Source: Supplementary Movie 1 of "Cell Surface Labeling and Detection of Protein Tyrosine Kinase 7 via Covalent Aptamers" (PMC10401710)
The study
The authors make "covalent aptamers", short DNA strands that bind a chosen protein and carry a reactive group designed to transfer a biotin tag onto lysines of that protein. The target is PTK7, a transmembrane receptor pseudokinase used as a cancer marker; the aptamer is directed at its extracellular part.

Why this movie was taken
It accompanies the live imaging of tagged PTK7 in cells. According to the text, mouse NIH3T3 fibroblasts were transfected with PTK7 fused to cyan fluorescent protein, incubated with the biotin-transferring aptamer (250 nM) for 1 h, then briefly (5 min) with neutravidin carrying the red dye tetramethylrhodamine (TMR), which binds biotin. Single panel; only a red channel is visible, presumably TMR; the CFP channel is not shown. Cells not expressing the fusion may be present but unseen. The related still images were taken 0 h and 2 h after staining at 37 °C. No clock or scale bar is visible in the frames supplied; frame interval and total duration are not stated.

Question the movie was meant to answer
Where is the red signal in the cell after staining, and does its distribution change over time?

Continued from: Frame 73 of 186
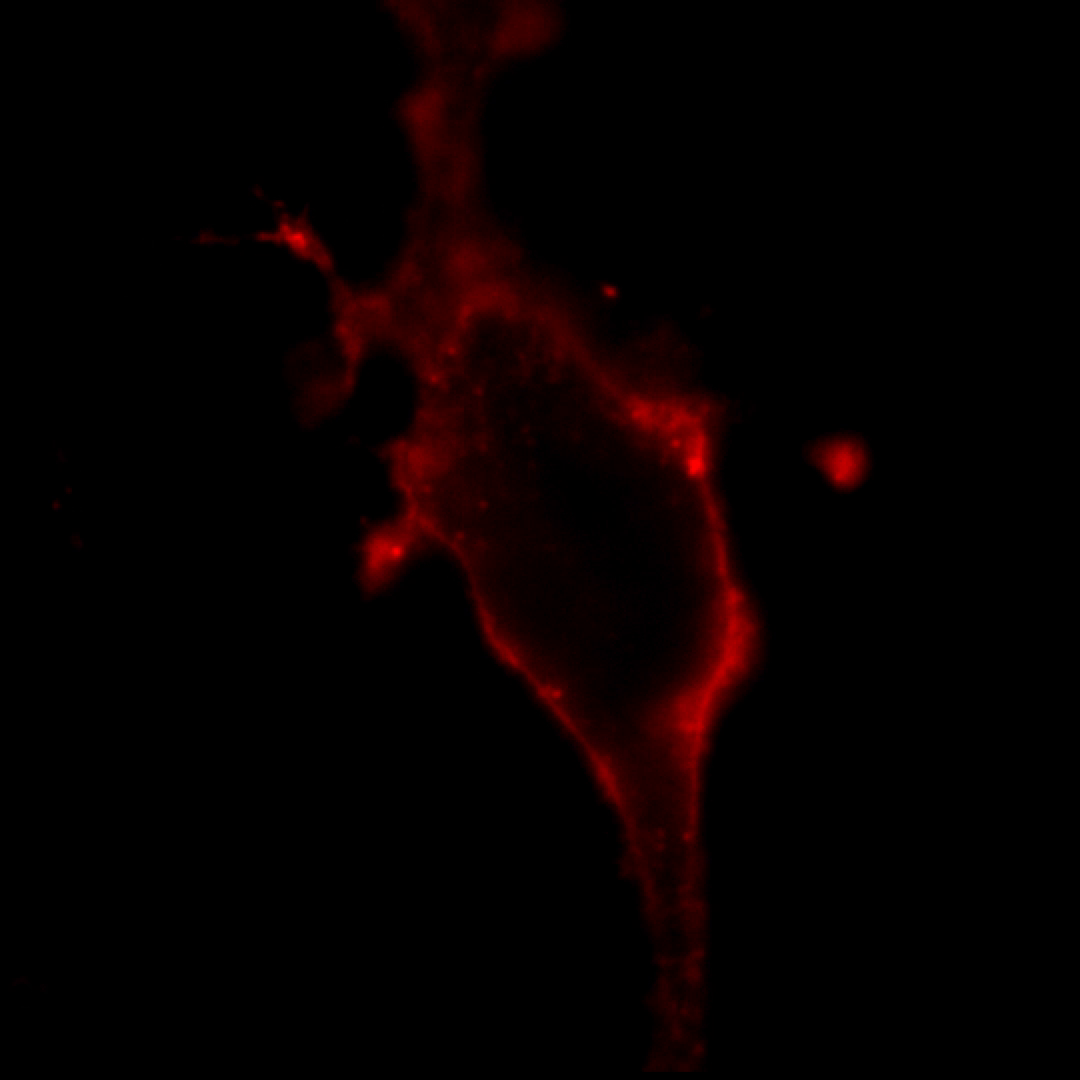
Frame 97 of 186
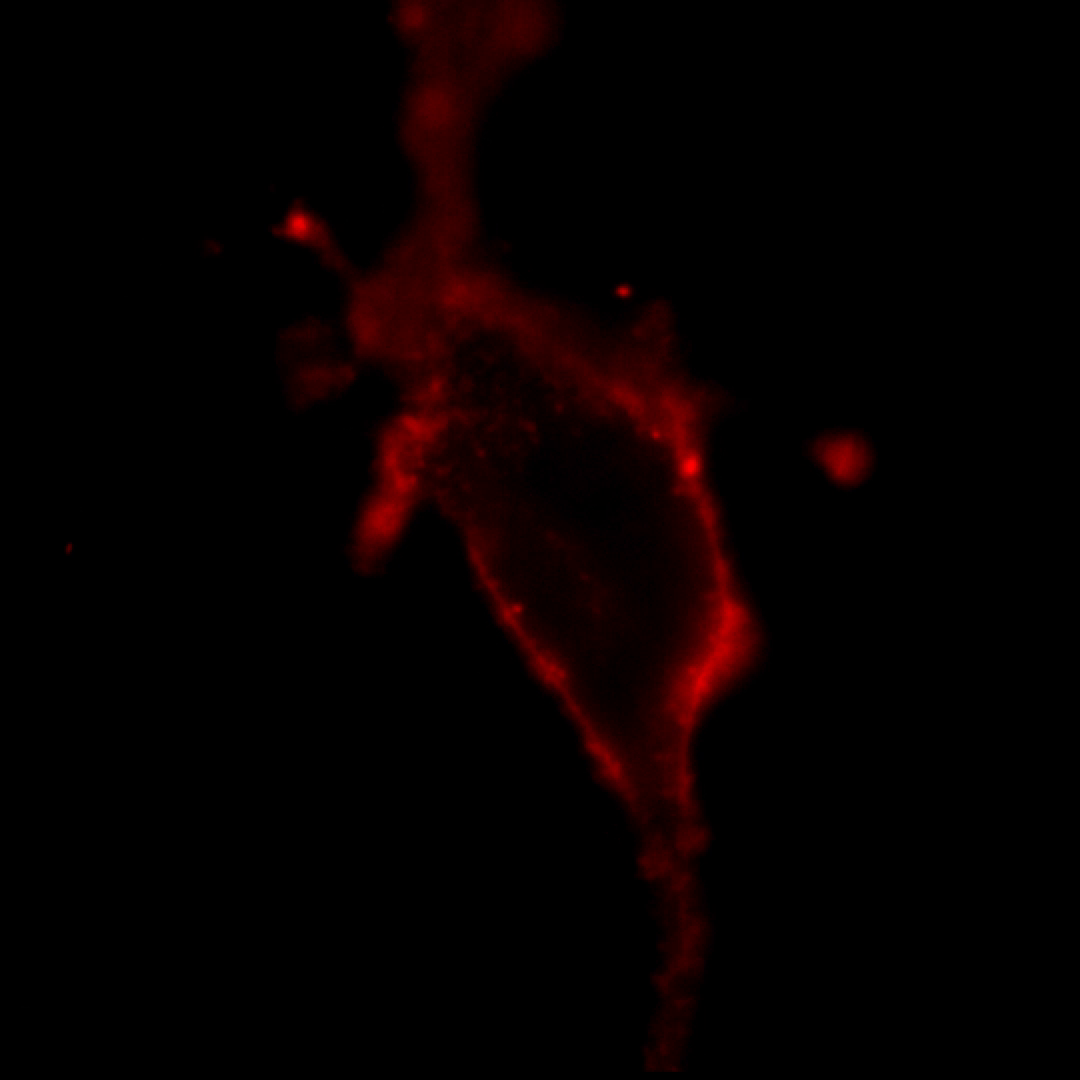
The fibroblast keeps reshaping its margin, and its surface still holds most of the tagged PTK7. In the upper body, scattered dots give way to a fine granular band reaching from the scalloped edge toward the dark centre, and a faint streaky patch appears deeper in the body and persists. Both emerge as the focal plane goes on rising: the process blurs and the bright body outside the cell dims further. Rough upper membrane, sloping over the body, is therefore the simpler reading, although endosomes gathering near the nucleus could look similar. No dot can be followed inward, and the share of signal well inside the outline stays near a quarter, so a net inward shift of receptor is not shown.

The margin changes more clearly. The lower corner and the knob above it merge gradually into one finger-like lobe, erasing one of the two arcs; local protrusion or a folding, retracting margin could do this. The upper arm loses its tip filaments and its tip rounds up, suggesting retraction, though defocus contributes. Along the edge below the lobe, small knobs persist at the membrane, which fits receptor clusters or microfolds rather than vesicles already released inside.

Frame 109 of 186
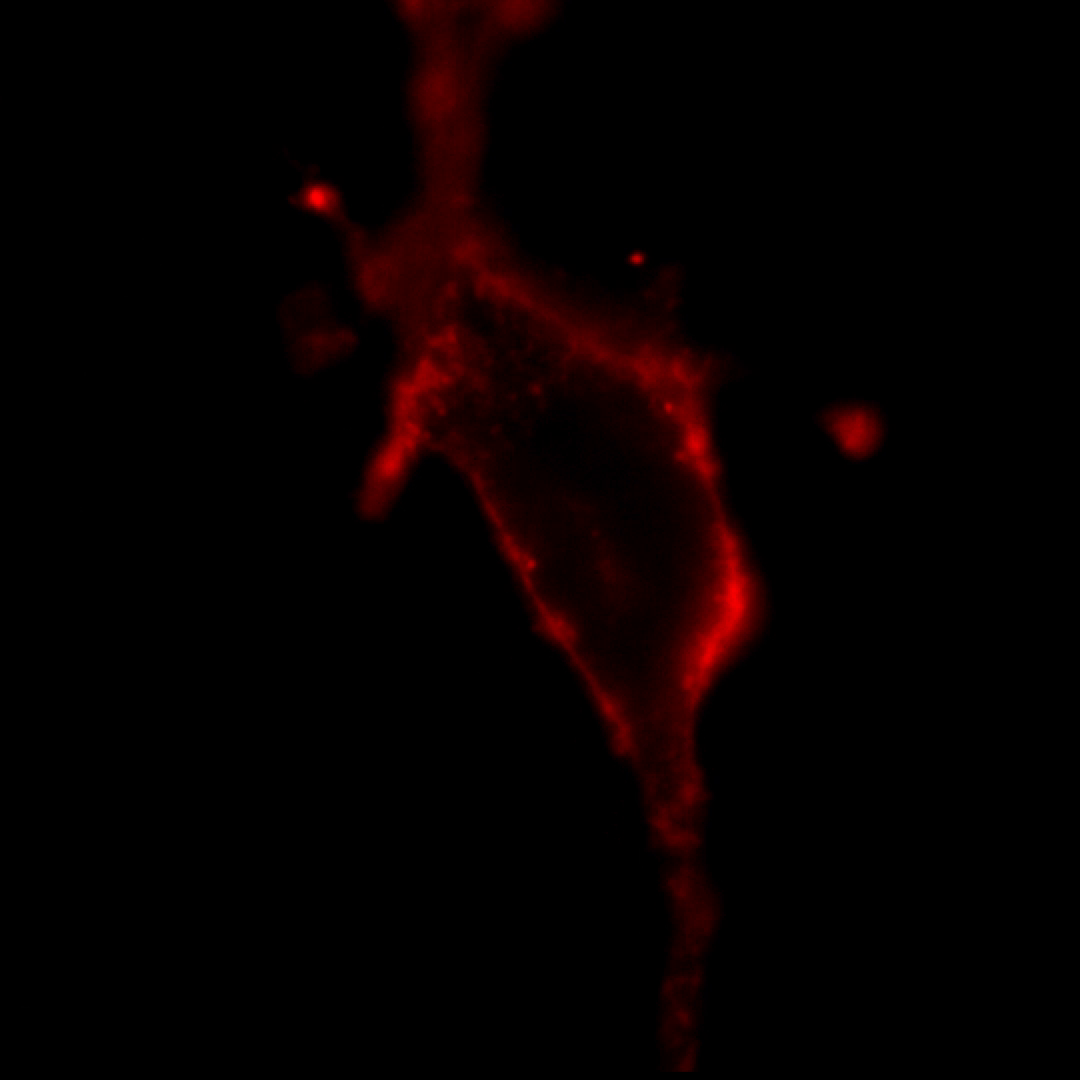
The fibroblast is pulling in part of its margin while most tagged PTK7 stays in the plasma membrane. After allowing for drift, the finger-like lobe becomes slimmer and its tip moves closer to the body. That favours retraction or folding over the local protrusion considered earlier, and probably reflects actomyosin tension. On the opposite flank, the sharp lower bulge relaxes into a smoother, bright curve.

The compact round spot above that bulge first lengthens along the membrane, then spreads into a granular stretch. A surface receptor cluster or fold rearranging explains this better than a vesicle moving inward, although a slight focus change could contribute.

In the upper body, one small dot stands out and keeps roughly its place within the cell, and the faint deeper patch also persists. Endosomes remain plausible, but neither signal shows progressive inward transport or clear accumulation. The interior stays mostly dark, so any uptake visible in this plane is still limited.

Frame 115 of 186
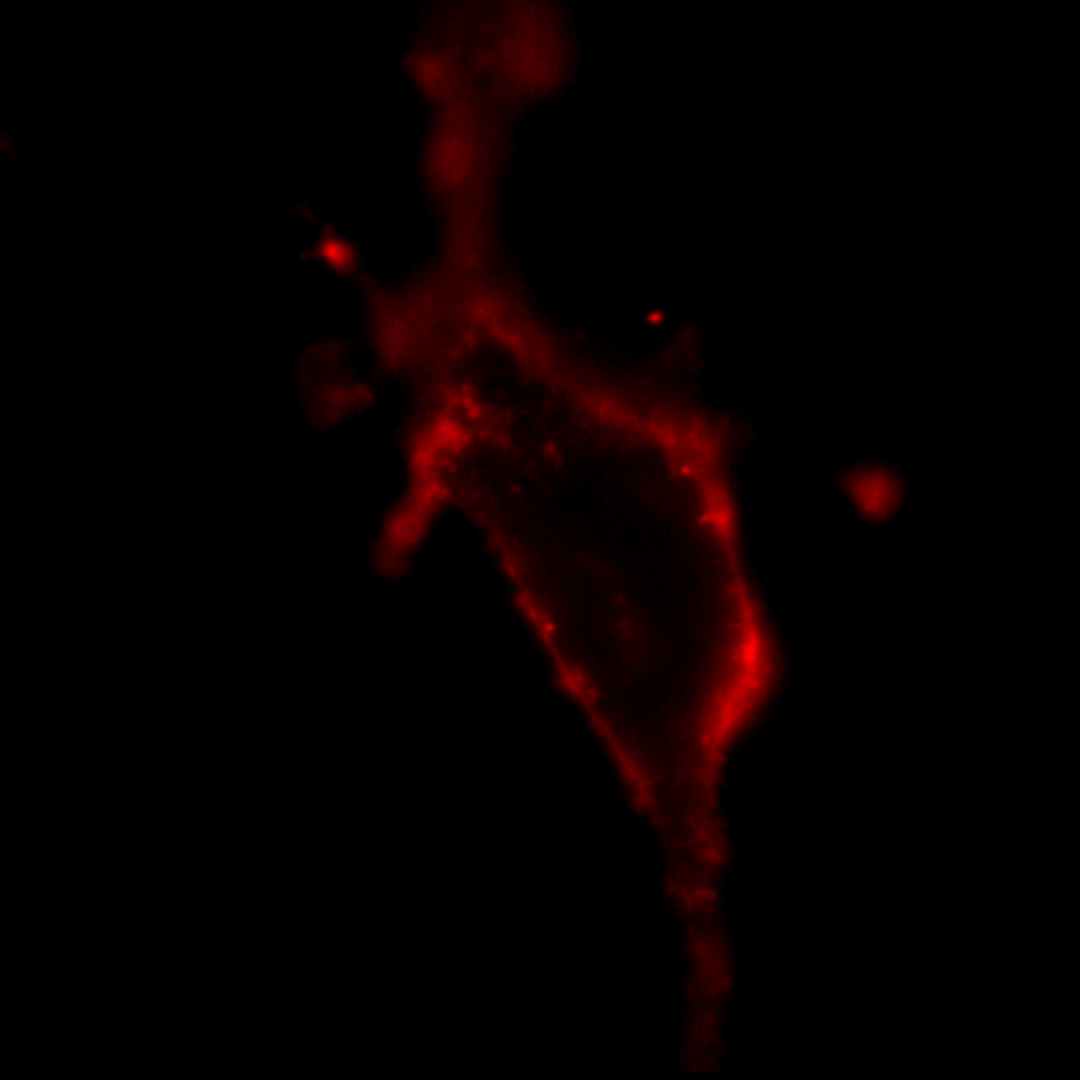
The fibroblast largely pauses its reshaping, and most of its tagged PTK7 stays in the plasma membrane. The body, upper arm and finger-like lobe all move with the material outside the cell, so the large shift is drift, and the lobe's retraction has stalled for now.

The clearest local change is on the flank above the bulge, where the granular stretch gathers into a short spur pointing into the cell while still joined to the edge. It could be a membrane infolding, an early step of uptake or a ruffle folding back, but no piece is seen to detach. Opposite, the edge just below the lobe turns from a smooth line into a row of small granules. Receptor clustering or microfolds would explain this, as would a slight focus change.

In the upper body, the standing dot broadens into a small cluster without moving inward, and the faint deeper patch holds its place. Endosomes remain plausible, but the dark interior gives no sign of bulk uptake.

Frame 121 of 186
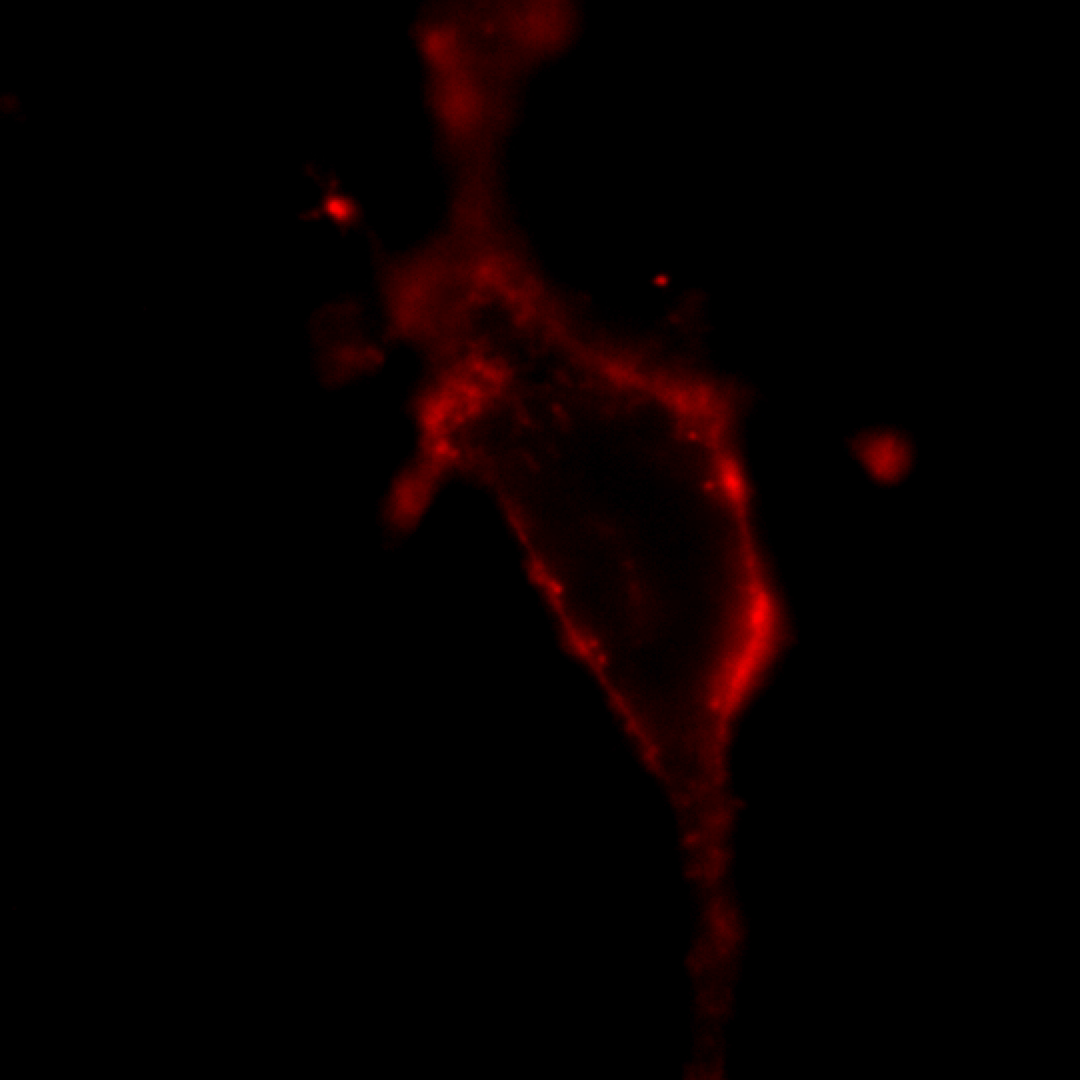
The fibroblast may now be pinching off a small vesicle of tagged PTK7, the best hint of uptake so far, although most receptor remains in the plasma membrane. The inward spur on the flank is replaced by a compact bright spot at the edge and a separate dot just inside it. After allowing for drift, the dot sits where the spur's tip was, so the link between them faded rather than the tip travelling inward. That fits scission of an endocytic bud, perhaps helped by neutravidin cross-linking, but a fold still joined above or below this plane would look the same.

On the opposite edge, one thickened patch resolves into small beads along its inner side, either early buds or microfolds. At the base of the lobe, tagged membrane spreads into a granular mesh, while the lobe largely follows the drift. The standing dot and deeper patch hold their places, so there is still no visible traffic towards the cell centre.

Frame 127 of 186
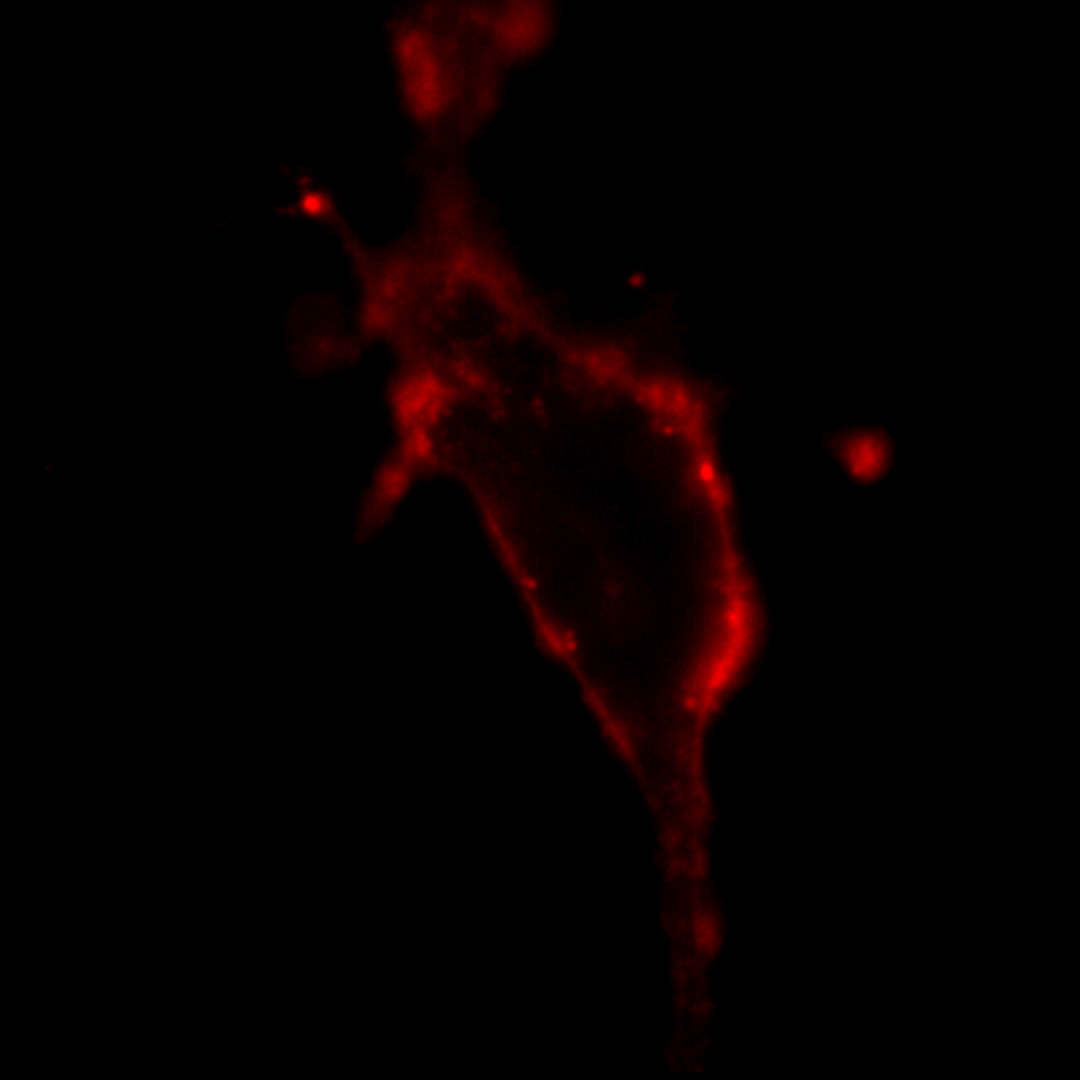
The fibroblast gives no follow-up to the possible endocytic scission. Once drift is allowed for, the dot just inside the flank is gone, while the compact spot keeps its place on the membrane. The dot could have left this plane as a vesicle or rejoined the edge as part of a fold, so the last note's best hint of uptake is now weaker. Other membrane-hugging dots persist: those below the flank ruffle and at the foot of the bulge stay put, and two beads on the opposite edge draw closer together without moving inward. That behaviour favours receptor clusters or microfolds.

The margin keeps remodelling. The lobe becomes a slim, beaded taper whose tip stays in place, and the mesh at its base gathers into a denser clump, probably as membrane is drawn back. A thin tether now clearly links the bright tip of the upper arm to the body, like a retraction fibre, though focus may help reveal it. The standing dot and faint deeper patch persist, and most visible PTK7 remains at the surface.

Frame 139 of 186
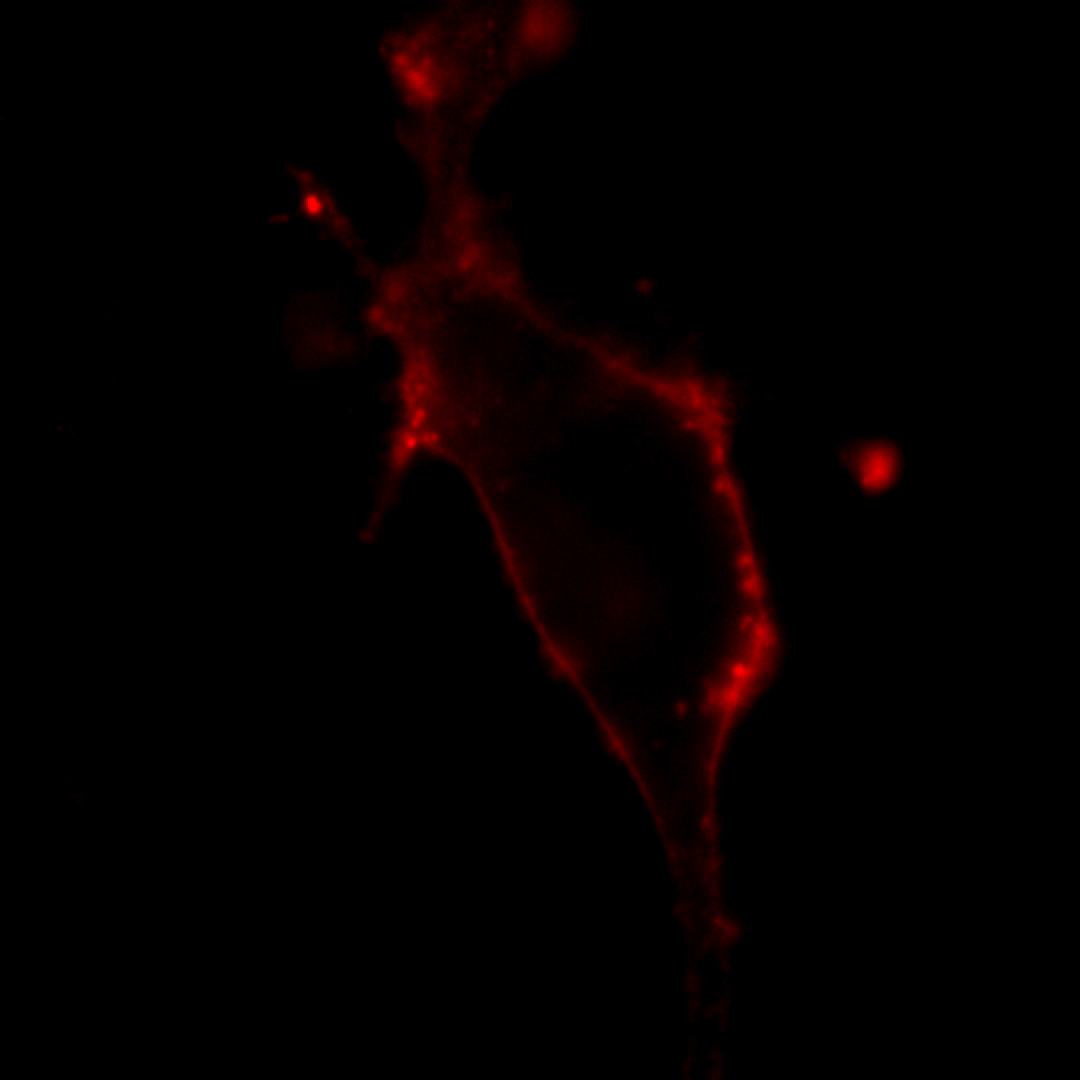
The fibroblast still keeps most tagged PTK7 in its plasma membrane, but a distinct dot now lies inside the edge at the foot of the bulge, clearly separated from it. Midway, a faint haze already sits at that spot while the neighbouring edge stays bright, so the dot probably comes into focus there and is not seen to travel in from the edge. An endosome is plausible; so is a fold joined above or below this plane.

Meanwhile the granular band and standing dot in the upper body fade almost completely, and the deeper patch becomes a diffuse haze. The edges sharpen, the lower process shows two walls around a darker centre, and the bright body outside the cell sharpens too, so the focal plane has probably dropped. Much of the earlier "perinuclear" texture was therefore likely upper surface membrane or vesicles at a higher level, weakening the evidence for uptake. Total signal from the cell falls by nearly 30% in this interval, mostly from the interior; a plane that no longer grazes the upper membrane would explain that without loss of receptor.

The lobe thins to a thread with its tip still in place, as a retraction fibre would. The bulge's smooth line resolves into beads, either clustered receptor or microfolds, while the beads opposite blend into the edge.

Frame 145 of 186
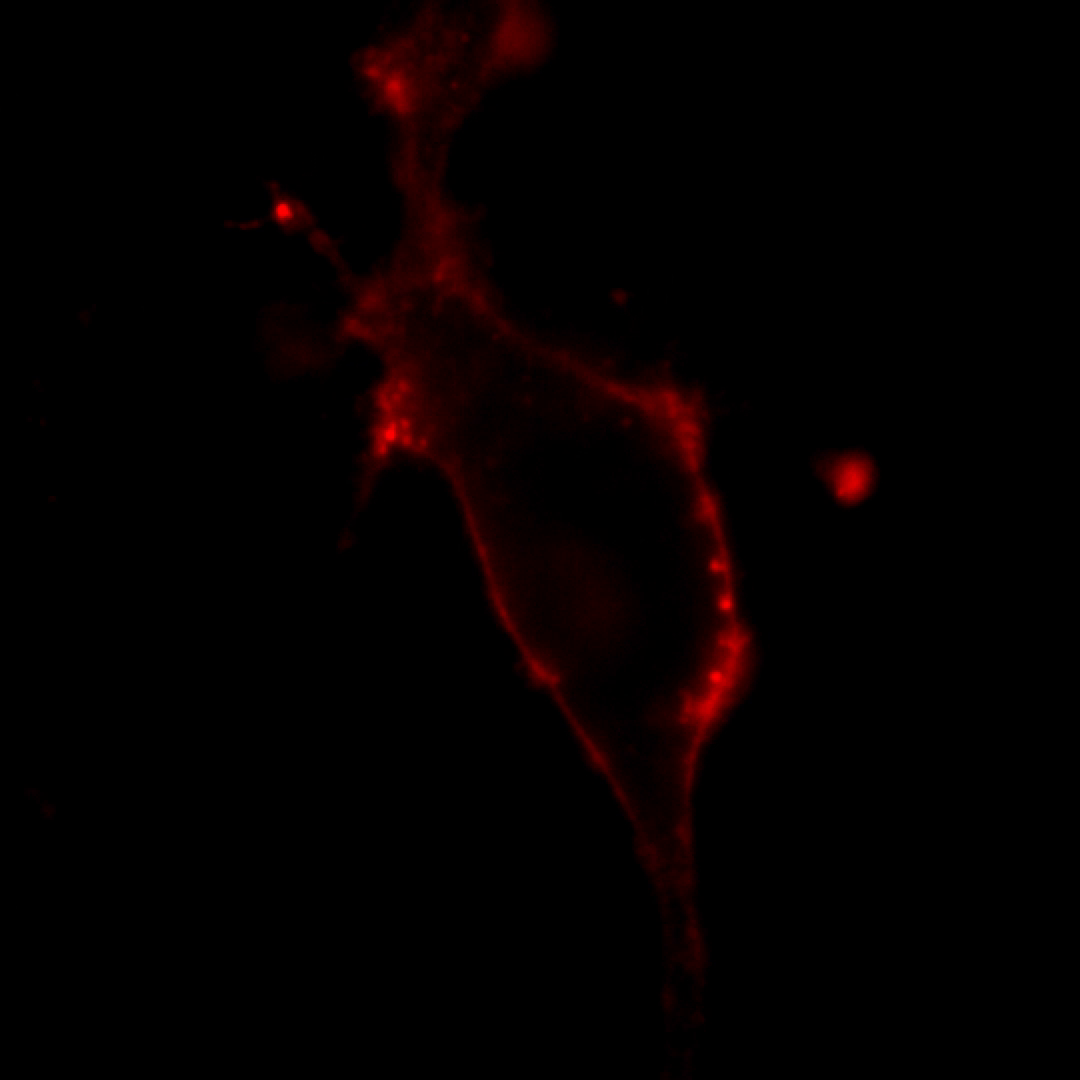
The fibroblast shows no further step in the possible uptake event, and most of its tagged PTK7 stays in the plasma membrane. The dot inside the foot of the bulge dims to a faint haze at the same drift-corrected place, so whatever made it, vesicle or fold end, has more likely slipped out of focus than moved away. A different faint dot appears inside the flank ruffle, but its origin is unseen. Slightly more substrate dots show, so a small downward focal shift may contribute to both changes.

Along the edge above the bulge, two beads become compact and brighter and move apart, yet both still touch the membrane. Receptor clusters or small buds sliding or rearranging at the surface would do this, perhaps with neutravidin cross-linking.

The lobe's thread fades while its faint tip stays put, and its base gathers into distinct granules, consistent with membrane retreating and leaving a retraction fibre. A filament beside the upper arm's tip now reaches farther out, either a thin protrusion or a fibre brought into focus.

